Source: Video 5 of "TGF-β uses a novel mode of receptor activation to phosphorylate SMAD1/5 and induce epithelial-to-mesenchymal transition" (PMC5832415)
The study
The authors use cultured mouse and human cells to ask which cell-surface receptors take part when TGF-β signals to SMAD1/5, and what this branch of signalling does. ACVR1 is a type I receptor usually classed as a BMP receptor.

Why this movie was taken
It is the TGF-β condition of a live biosensor test; companion movies show medium alone and TGF-β plus the TGFBR1 inhibitor SB-431542. NIH-3T3 mouse fibroblasts (a single stable clone, starved overnight in low serum) express ACVR1-IPF: ACVR1 fused to a circularly permuted YFP and FKBP1A. By design, FKBP1A bound to the inactive receptor keeps the YFP dim, and its release on receptor activation lets the YFP fluoresce. Single greyscale panel, brighter meaning more YFP signal; confocal z-stacks, quantified in the paper as maximum projections. Imaged for 3.5 h after adding 2 ng/ml TGF-β; Methods say every 15 min, a figure legend says 30 min. About 15 distinct frames; no clock or scale bar.

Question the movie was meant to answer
Does the fluorescence of the ACVR1 biosensor change after TGF-β is added, and if so, when and where in the cells?

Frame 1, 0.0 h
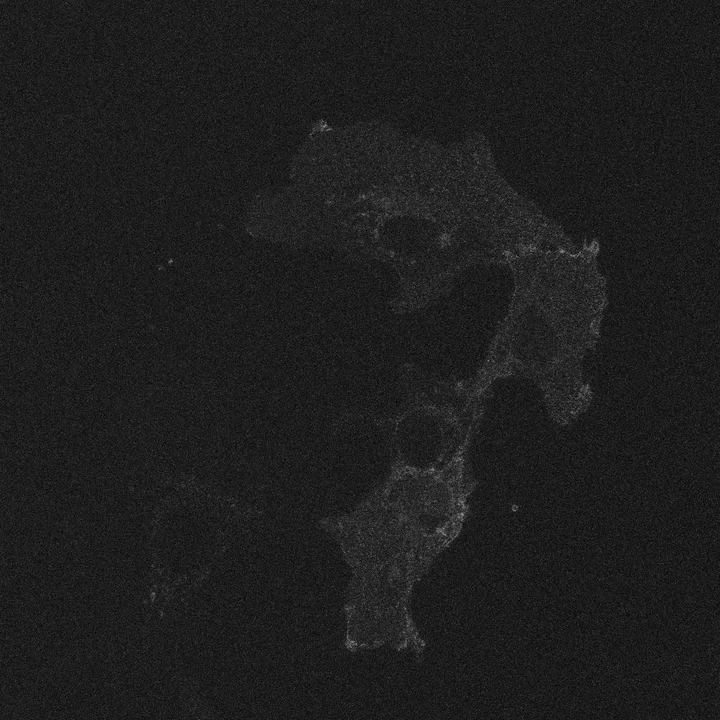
These fibroblasts carry ACVR1, a single-pass transmembrane type I receptor, fused to a sensor that reports its own activation. At rest, FKBP1A docks on the receptor's juxtamembrane GS domain and keeps the kinase inactive; in this construct it also keeps the attached YFP dim. From other work, TGF-β binds TGFBR2, which pairs with TGFBR1 and phosphorylates its GS domain, driving SMAD2/3 signalling. The experiment asks whether ACVR1 is also activated, which should release FKBP1A, brighten the YFP and could link TGF-β to SMAD1/5.

At the start the sensor is close to its quiet state: a chain of touching, spread cells is only slightly brighter than the background, and a separate neighbour is barely detectable despite the clonal origin. The weak signal spans the cell bodies, leaves nuclei dark, and is stronger at ruffled edges, cell contacts and granules beside the nucleus. That fits a membrane protein at the surface and probably in ER, Golgi or endosomes. Stronger edges need not mean active receptor, since folded or overlapping membranes pack in more sensor. The residual glow may be incomplete quenching, low basal activity or autofluorescence, so this frame serves as the baseline for each cell.

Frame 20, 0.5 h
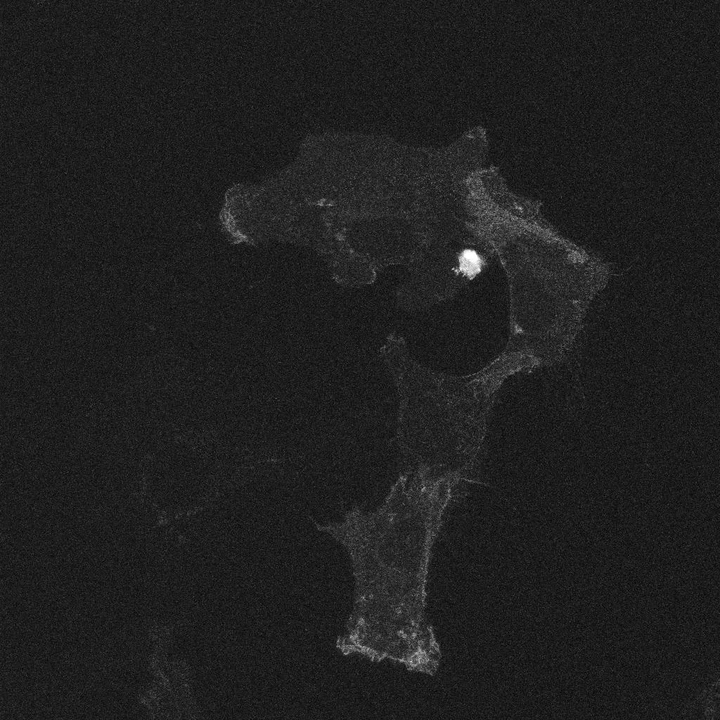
The fibroblasts are actively remodelling their edges, and the sensor brightens most there, while a smaller rise has already begun in some cell bodies. The lowest cell's broad free margin has become a ruffled, clearly brighter band, and the upper cell has pushed out a new bright-rimmed lobe. Flat, unruffled parts of the upper cell are about 1.5 times their starting signal, the lowest cell's rear about 1.3 times, and the middle cell hardly changed. The edge signal could be early ACVR1 activation, but ruffles also stack membrane and concentrate inactive sensor. The body rise is harder to explain by folding and could be early FKBP1A release.

The bright strip between the upper cell and its neighbour is probably largely overlap: the neighbour has extended across the contact, and projection would add their signals. That neighbour has also withdrawn its lower lobe, leaving faint threads that look like retraction fibres. A further, spindle-shaped cell, only a dim tip at the start, crawls in beside the barely detectable neighbour.

A compact body, smaller than a nucleus and far brighter than any cell, appeared by 0.3 h against the upper cell. It is probably a dead-cell fragment or aggregate that settled there, and should not be counted as receptor activation.

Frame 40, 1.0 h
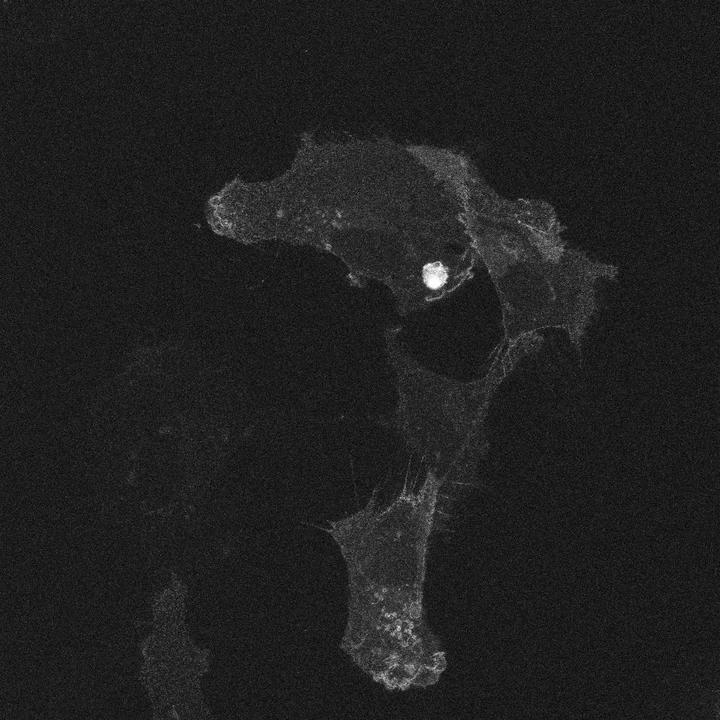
The lowest fibroblast now carries sensor on internal membranes: a cluster of ring-shaped vesicles with dark centres has built up behind its ruffled margin, about a dozen at 0.7 h and prominent by 1.0 h. They are probably macropinosomes, which form when ruffles fold back and trap fluid (PMC4689489), and would carry surface ACVR1 inward. The YFP sits on the receptor's cytosolic side, so it should outline each vesicle. Receptors can keep signalling from endosomes, but the rings could equally hold concentrated, inactive sensor.

This cell is also moving away from the chain, pushing its ruffled end forward while its opposite end withdraws from its neighbour and leaves taut retraction fibres. The bright strip between the two upper cells has changed shape as their edges slide across each other, which supports overlap.

The cell bodies are still dim but have kept gaining: flat regions of the upper cell are now about twice their starting signal, and the middle cell and the lowest cell's rear about 1.6 times. A rise shared by separate cells away from ruffles fits gradual FKBP1A release, although sensor accumulation or changing cell thickness could add to it.

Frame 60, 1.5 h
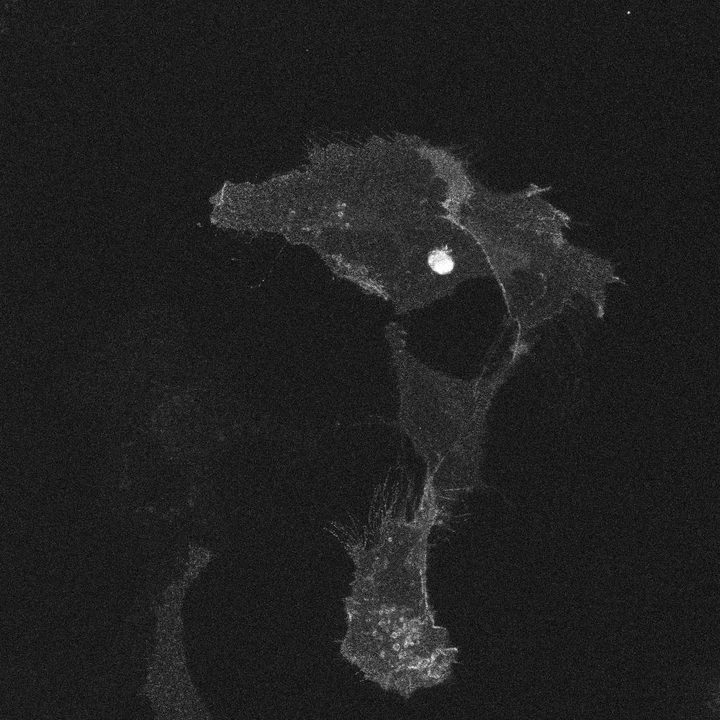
The fibroblasts' brightest edge signals turn over with their ruffles, which points to folded membrane more than sustained ACVR1 activation. The upper cell's curled ruffle near its neighbour is gone by 1.2 h, and a thin, dim lamella occupies that margin by 1.5 h. Its ringed, ruffled tip flattens into a straighter margin but keeps a bright streak, while a new bright ruffle rises along its lower free edge. Brief local activation could do the same, but would have to track membrane shape closely.

The lowest cell's rear sends out a short lobe toward the chain at 1.2 h, then pulls it back, leaving a brush of beaded retraction fibres; a narrow strand still joins it to its neighbour. Its ring-shaped vesicles persist behind the front, consistent with macropinosomes that retain sensor-bearing membrane after ruffles collapse.

Cell bodies continue to brighten, by roughly a quarter to a third since 1 h in the flat parts of the upper, middle and lowest cells, which now carry 2 to 2.6 times their starting signal. Bodies that climb while ruffles come and go fit a separate, diffuse process, possibly FKBP1A release across the cell.

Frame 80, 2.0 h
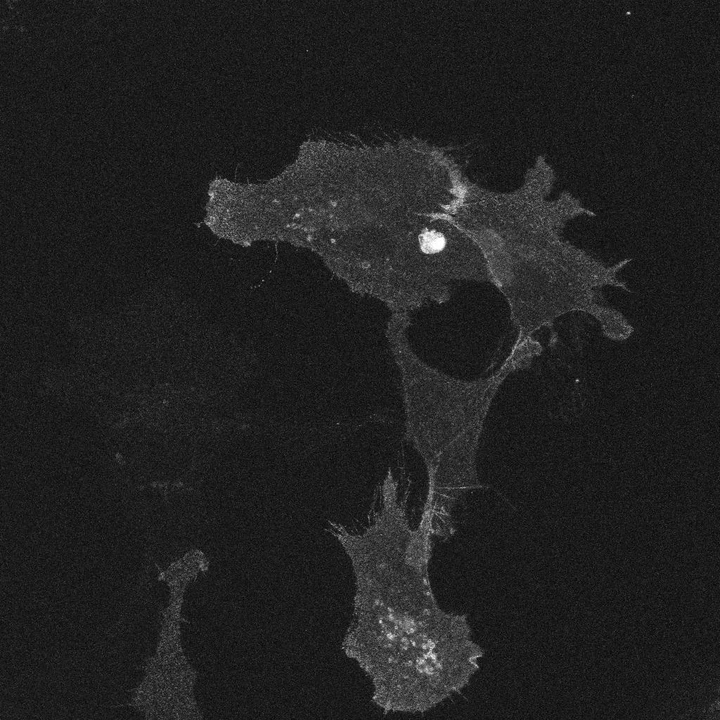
The fibroblasts share a steady rise in sensor signal across their bodies, now plain by eye: flat regions of the upper, middle and lowest cells carry about 2.3 to 3.3 times their starting signal, and the right-hand cell about twice. The spindle-shaped cell that crawled in brightens as well, while the empty background does not. Ruffle folding does not explain this, and it fits a gradual release of FKBP1A from ACVR1. New sensor synthesis or changes in cell thickness could contribute, and this movie alone cannot show that TGF-β is the cause.

Ruffling instead declines in places: the upper cell's bright lower ruffle is largely gone by 1.7 h, and the lowest cell's folded front has opened into a smoother fan by 2.0 h. Behind it, the vesicles gather into tighter, brighter clusters, probably as macropinosomes move inward and mature or fuse; concentrated receptor may account for their brightness.

The right-hand cell pushes out several lobes, and the middle cell's arm meets the upper cell, so the cells remain motile.

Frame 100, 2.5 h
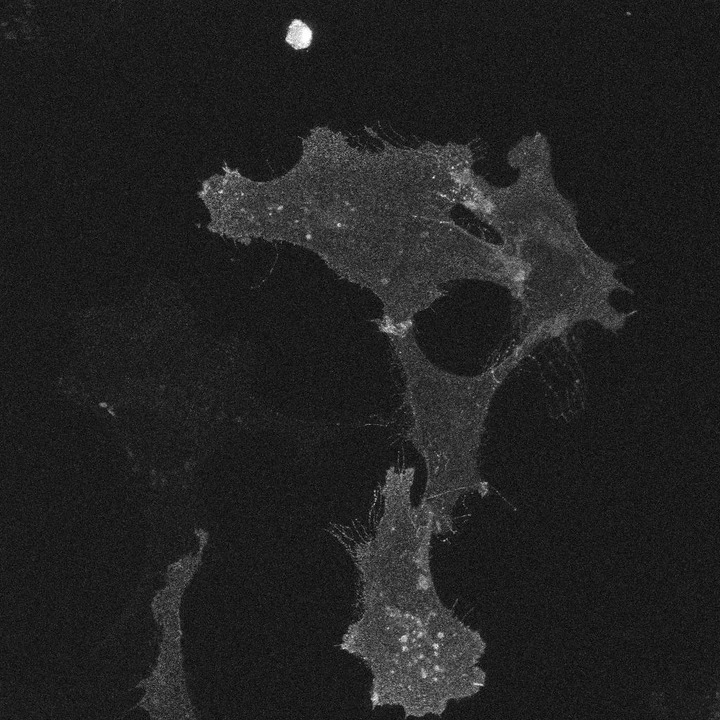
The fibroblasts' diffuse sensor signal keeps rising: flat bodies of the upper, middle and lowest cells are about 15 to 30% brighter than at 2.0 h, or roughly 3 to 4 times their starting level. The steady gain while edges change shape fits sustained, cell-wide release of FKBP1A from ACVR1, though accumulating sensor protein could look similar.

The contact between the upper cell and its right-hand neighbour is partly pulling apart. A gap crossed by taut membrane threads opens by 2.2 h and has become a clear oval hole of similar size by 2.5 h, while the bright contact strip breaks into patches and dots. A new bright patch marks the upper–middle cell contact, probably overlapping or folded membrane. The right-hand cell withdraws its lower lobe, leaving retraction fibres.

The lowest cell's vesicles have dispersed into separate rings and dots, so the tight clustering at 2.0 h was temporary rather than steady inward gathering or fusion. The compact body changes shape at 2.2 h, then probably detaches: a similar one lies off the cells by 2.5 h, supporting debris.

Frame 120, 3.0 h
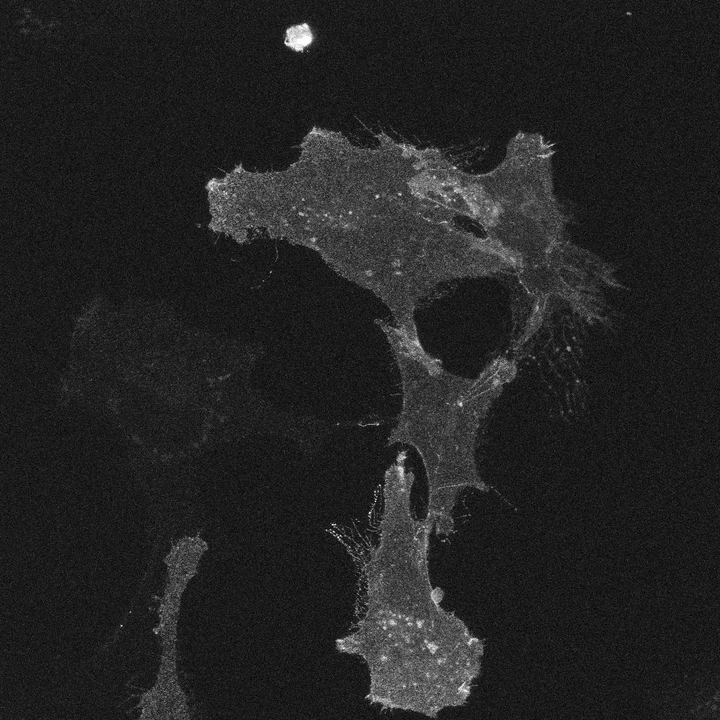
The fibroblasts' diffuse ACVR1 sensor signal climbs further by 3.0 h: flat bodies gain about a fifth to a quarter in the upper cell and the lowest cell's rear and about 40% in the middle cell since 2.5 h, reaching roughly 3.5 to 5 times their starting level. Even the barely detectable neighbour, now spread into a thin sheet with an arm toward the middle cell, shows its outline better, though it remains far dimmer, probably because it carries little sensor. A gain shared by separate cells fits continued FKBP1A release, but sensor accumulation or thicker cells could add to it.

The right-hand cell withdraws its outer margin, which is spiky at 2.7 h and reduced to a dim fan of retraction fibres by 3.0 h. Its arm to the middle cell thins as a bright, folded knob forms at the junction. The hole between it and the upper cell nearly closes, and the bright contact beside it widens into finger-shaped overlaps. The upper cell's contact with the middle cell lengthens into a streaked strip, as expected if one cell slides over the other.

The lowest cell keeps scattered vesicles, and a rounded, bleb-like bulge now protrudes from its flank, where a bright round spot sat at 2.7 h.

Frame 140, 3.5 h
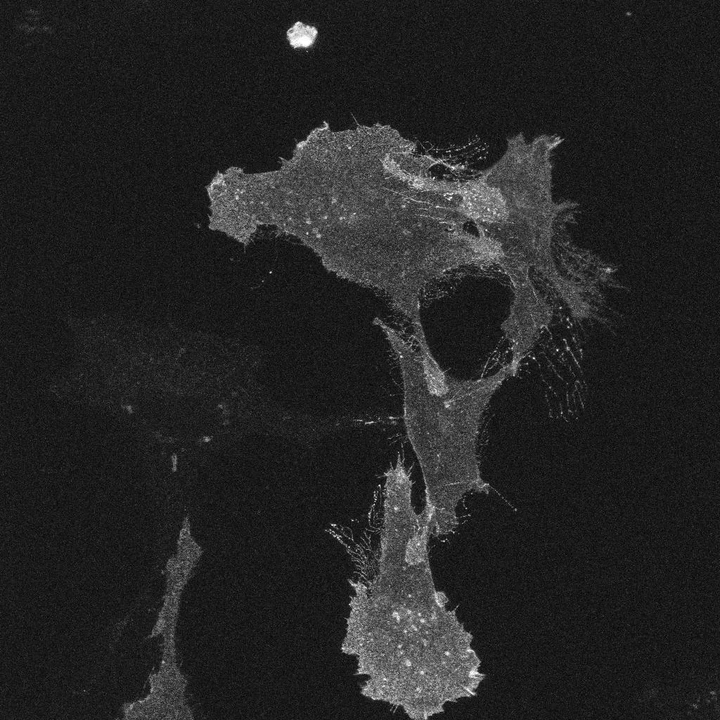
The fibroblasts end the movie with their diffuse ACVR1 sensor signal still climbing and no plateau: since 3.0 h flat regions of the upper and middle cells gain close to 30% and the lowest cell's broad front about 15%, while that cell's rear holds level. This late, cell-wide gain fits slow, sustained FKBP1A release better than a brief pulse at ruffles, though sensor accumulation remains possible. The barely detectable neighbour changes little further.

The strongest local signals still follow cell contacts. The upper cell and its right-hand neighbour keep a bright, finger-shaped overlap, while a gap spanned by beaded retraction fibres opens beside it by 3.5 h. The patch where the middle cell's tongue lies against the lowest cell, faint at 3.0 h, is bright again by 3.2 h; its coming and going at one contact fits changing overlap. The right-hand cell's folded knob is gone by then, and its arm later spreads into a broader sheet.

The lowest cell rounds its front into a spiky fan. Its vesicles have dwindled to a few small dots that stand out less from the brightening body, as expected if macropinosomes shrink or return membrane to the surface, though focus could contribute.

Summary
ACVR1 is a membrane receptor kept inactive by FKBP1A on its GS domain (PMC7911104). In this biosensor, activation should release FKBP1A and let the YFP fluoresce. At 0.0 h, just after TGF-β addition, the fibroblasts are dim. By 0.5 h ruffling margins brighten most, where stacked membrane also concentrates inactive sensor, but flat bodies have already begun to rise. They reach about 1.6 to 2 times their starting signal by 1.0 h, 2.3 to 3.3 times by 2.0 h and 3.6 to 6 times by 3.5 h in the upper, middle and lowest cells, without a plateau overall; the right-hand cell gains less. Meanwhile ruffles come and go. By 1.0 h the lowest cell has filled with ring-shaped vesicles, probably macropinosomes carrying surface membrane inward; they cluster at 2.0 h, scatter, and dwindle to a few dots. That cell also moves away from the chain, leaving retraction fibres. The brightest patches follow contacts, where cells slide over each other and their signals add. The slow, diffuse gain fits sustained FKBP1A release.

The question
Largely answered. Fluorescence rises after TGF-β addition: it starts within the first 0.5 h, is plain by eye at about 2.0 h and is strongest at 3.5 h, across flat cell bodies. Local signals at ruffles and contacts cannot be separated from stacked membrane. Nuclei stay discernible as darker areas, to about 1.5 h in the upper cell and 2.7 h in the right-hand cell, but fill in relative to the body. That would fit more signal in membrane above and below the nucleus, though flattening or focus may contribute.

The companion movies show what TGF-β adds. With medium alone, flat bodies also rise gradually, from about 4–6 to 12–19 grey levels above background; here they go from about 8–12 to 31–50. With SB-431542, two cells end at only about 5–7. So the larger absolute rise fits a TGF-β response that needs TGFBR1 kinase activity, but some of the gain does not need added ligand. Starting levels differ, the fold changes overlap with medium alone, and each movie holds only a few cells, so sensor accumulation is not excluded.

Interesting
1. Ring-shaped vesicles fill the lowest cell after ruffling (1.0 h), cluster (2.0 h), scatter (2.5 h) and dwindle (3.5 h). They are probably macropinosomes, and might carry ACVR1 into signalling endosomes (a guess). No such cluster appears in the NIH-3T3 medium-alone or SB-431542 movies, but one cell cannot link it to TGF-β. Test with fluid-phase dextran, EIPA, and RAB5 or EEA1 staining.

2. Retreating cells leave beaded, sensor-bearing fibres on the substrate, notably beneath the right-hand cell at 2.5 and 3.5 h. I am confident these are retraction fibres. The beads could be migrasomes, which grow on such fibres (PMC5674152), but that is speculative. Test with TSPAN4 labelling, electron microscopy and longer tracking.

3. One neighbour stays far dimmer although the cells are clonal, and brightens only faintly as it spreads. Sensor silencing, faster receptor turnover, or thinner spreading are possible. Fibroblasts in medium alone also brighten, perhaps through autocrine ligand, recovering sensor synthesis or cell rounding (guesses). Test both with a second fluorophore fused to the receptor, and normalise the YFP rise to it; add a ligand trap to the medium-alone cells. This would separate activation from accumulation.

